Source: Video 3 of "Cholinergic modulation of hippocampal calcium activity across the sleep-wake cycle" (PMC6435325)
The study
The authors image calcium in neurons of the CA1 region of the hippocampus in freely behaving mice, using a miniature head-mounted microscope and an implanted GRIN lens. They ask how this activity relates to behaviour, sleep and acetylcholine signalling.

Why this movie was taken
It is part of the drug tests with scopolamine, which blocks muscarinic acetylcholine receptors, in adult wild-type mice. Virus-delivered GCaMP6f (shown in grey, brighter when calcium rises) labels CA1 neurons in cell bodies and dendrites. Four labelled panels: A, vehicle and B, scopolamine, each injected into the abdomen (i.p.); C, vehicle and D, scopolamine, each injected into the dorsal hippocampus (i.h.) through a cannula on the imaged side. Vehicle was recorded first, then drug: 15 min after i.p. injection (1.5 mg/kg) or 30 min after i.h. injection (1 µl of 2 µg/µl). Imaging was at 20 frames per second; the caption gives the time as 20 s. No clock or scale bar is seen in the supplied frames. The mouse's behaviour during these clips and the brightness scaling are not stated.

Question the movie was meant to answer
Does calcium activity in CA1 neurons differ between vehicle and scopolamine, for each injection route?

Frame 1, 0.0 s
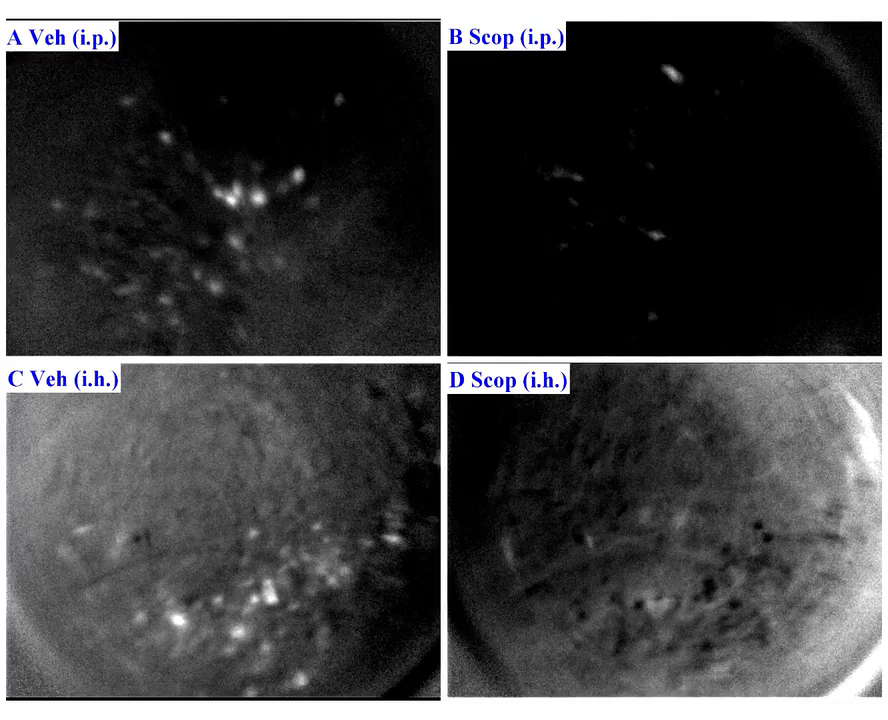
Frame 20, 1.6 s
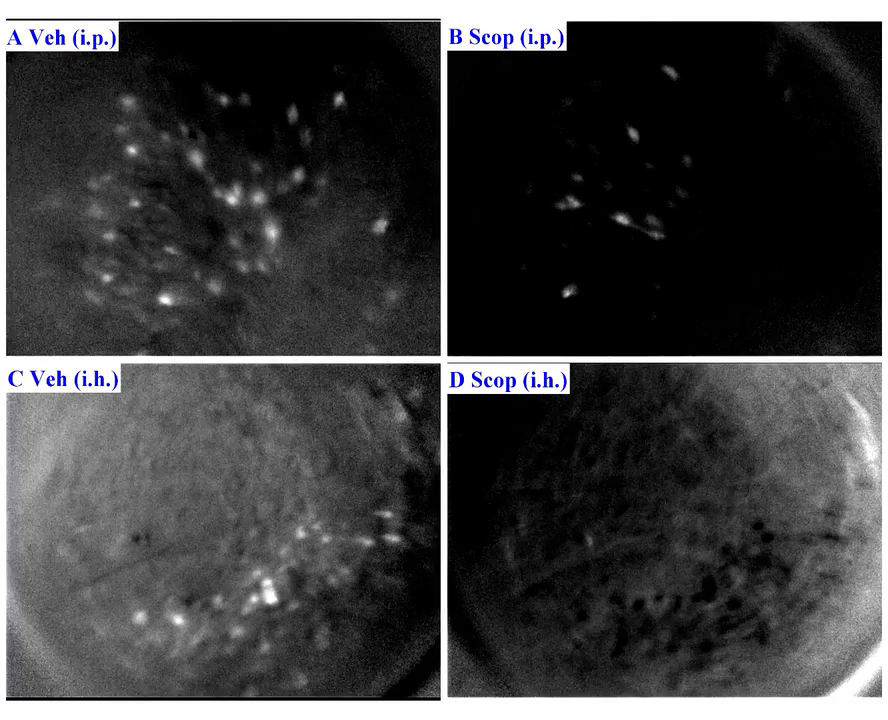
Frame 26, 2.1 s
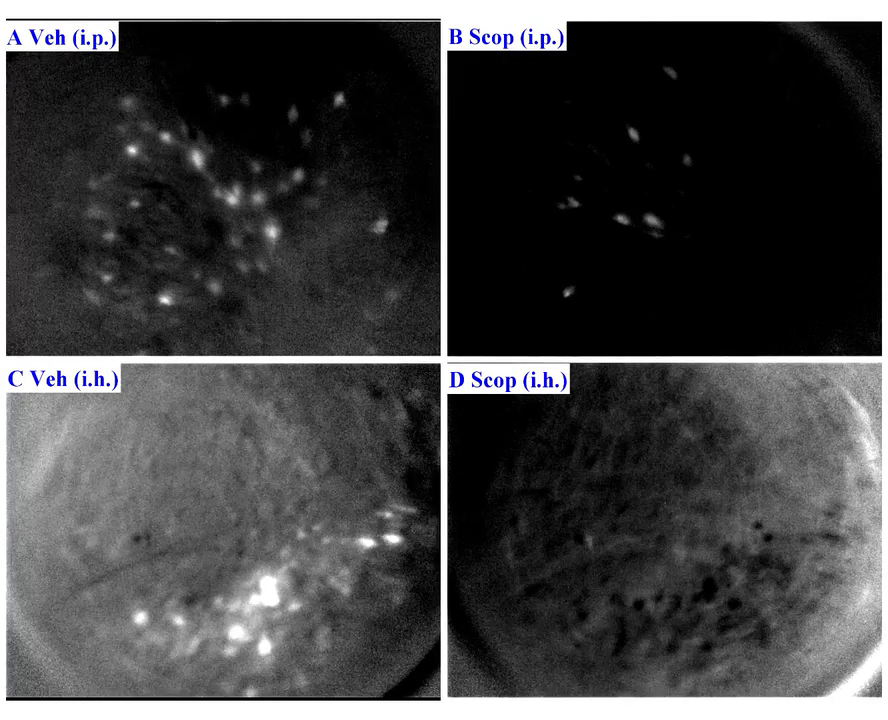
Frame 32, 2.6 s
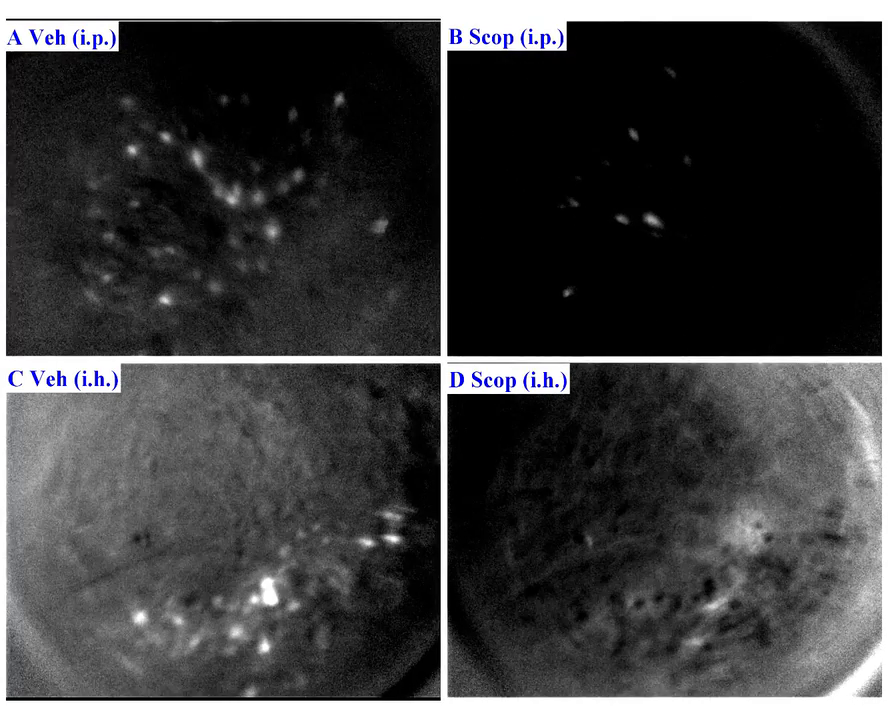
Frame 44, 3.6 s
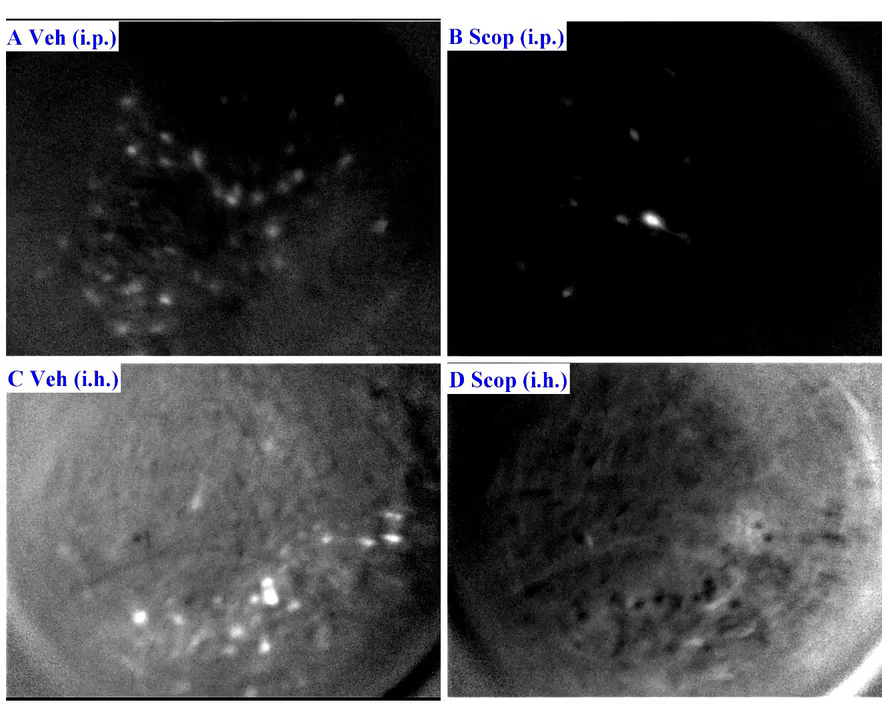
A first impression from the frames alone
Contrast seems to invert in the opposite direction at one site: dark under vehicle, light under scopolamine. Seen: most somata bright under i.h. vehicle fall on dark spots under scopolamine. The two spots that stay dark throughout vehicle seem to coincide with a small, persistently light spot or short streak under scopolamine. The notes do not describe this reverse match. Inference: if both clips were referenced to a shared baseline, a cell quieter under drug becomes dark and a cell quieter under vehicle becomes dark there. The pair would then mark a cell or process with higher calcium under muscarinic block, such as a disinhibited neuron. Two-way inversion would also be the best evidence that dark spots are a referencing effect. A small registration offset or a bright structure beside a vessel could imitate it.

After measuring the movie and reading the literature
Flipped contrast at one site: probably shared baseline
One of two neighbouring dark spots turns light after the drug, but nearly all fine detail in these two clips flips the same way, a similar flip occurs in a clip pair without any drug, and the light spot never flickers, so it is more likely a product of how the clips were normalised than a neuron woken by the drug.

The deciding test, raw fluorescence at the site with a separate baseline per recording, cannot be run on this published video. What follows is inference from its pixels.

The reader saw two dark spots under intrahippocampal vehicle that seemed to turn light under scopolamine. One of the two does. The left spot is dark in both clips at the same place within 0.2 px. The right one, a weak tilted streak, is dark under vehicle and light in 80 of 80 unique drug frames, but the match is imperfect: masks overlap by 57% and fit best 5 px apart.

The flip is not special to this site. Fine texture of the two mean images anticorrelates at about -0.6, even away from the active cells. All 14 bright vehicle peaks are dark under drug and all 6 bright drug peaks are dark under vehicle; 276 local shifts gave at most 6 and 3. The weakest direction, vehicle dark to drug bright, is 3 of 5. Two registered recordings shown against one baseline would look like this, and the reader's referencing idea is supported by the texture more than by the pair.

The inversion also occurs between RUN and REST in Video 1, where no drug was given (r -0.32; 9 of 12 REST bright peaks are negative in RUN), and in the intrahippocampal pair of Video 2 (r -0.41). It is not universal. Neither of two intraperitoneal pairs inverts as a whole, and in Video 2's i.p. pair 7 of 13 dark peaks stay dark. The left spot, dark in both clips, also needs a baseline that includes other frames, or display clipping. I therefore put the shared baseline at about 75%; the paper passages read do not define one.

The disinhibited-neuron idea is not supported. The light streak varies no more than empty tissue (sd 1.9), while 3 of 5 other bright sites in the same clip fluctuate strongly. Dark-to-bright spots also appear after CNO, which drives cholinergic neurons, and without drug. A steady calcium rise is not excluded, since a static signal has no transient to find; another bright site is nearly static too.

The streak is probably an object whose position, focus or resting brightness differed between recordings about 6,800 s apart. Drug and elapsed time are confounded, and this is one site in one animal. Figure 4, its two supplements and its main source data contain traces and means only. The nearest opened paper, PMC8017225, reports lower CA1 activity after scopolamine and no such spot in the passages read. Nothing biological is left as new.

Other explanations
1. Disinhibited neuron, tonically higher calcium under scopolamine (about 8%). For: partial overlap and similar tilted outline. Against: no fluctuation in D (sd 1.9); dark-to-bright sites also occur after CNO, the opposite manipulation (5/13 and 4/7), and without drug (2/8); 5 of 5 i.h. mice have lower event rate after scopolamine, though a mean could hide one cell. Untested: raw fluorescence.
2. Calcium-loaded cell or autofluorescent object brighter in the later recording (about 25%, overlaps the main reading). For: static. Against: nothing direct; drug and elapsed time are confounded. Untested.
3. Displacement or refocus of a fixed structure (about 40%, within the main reading). For: 5 px offset and dark/bright doublet in D; local residual shifts up to 2-3 px in other patches. Against: the adjacent left spot moves under 0.2 px and no matching bright copy is evident in C.
4. Coincidence of two unrelated objects (about 10-15%). For: overlap only 57%, offset 5 px, weak C dark peak. Against: 6/6 D bright peaks match, null mean 0.8, maximum 3.
5. Frame-by-frame subtraction of one clip from the other: not supported, temporal r 0.02 in active pixels, like rolled controls.
6. Vehicle transient at 5.8 s being the same object: not supported; its peak is at (139,185) with another orientation. It lies near the lower end of the D streak, so identity is not fully excluded.

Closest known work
Nearest opened: PMC8017225 (passages), scopolamine with CA1 miniscope imaging; same drug and method, reports lower firing rate and degraded spatial coding, says interneurons respond variably to muscarinic agonists; no inverted or persistently bright site in the passages read. PMC6435325 (source, passages opened): same recordings, population decrease. Search abstracts only, not opened: PMC11232372 (GCaMP-filled calcium-loaded cells in traumatised slices), PMC9205633 (Minian miniscope pipeline). That dF/F goes negative where F is below F0 is established knowledge. Left as new: nothing biological that is shown; only the measured inversion of these published clips.

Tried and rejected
Global misregistration: panels align at zero shift, yet texture is inverted. Drift within clips: C within 0.6 px, D within 0.1 px. Frame-locked subtraction. Chance from a crowded soma band: local-shift null, rejected for three of four directions with no shift reaching the count, and 0.011 for the fourth. Noise test for raw against dF/F scaling: inconclusive (streak 6.4, ring 7.3). i.p. pairs as a repeat of whole-texture inversion: came out negative in 2 of 2. My first statement that Video 1 was untestable was wrong; on unclipped pixels RUN/REST is measurable, the other Video 1 pairs are too black to judge.

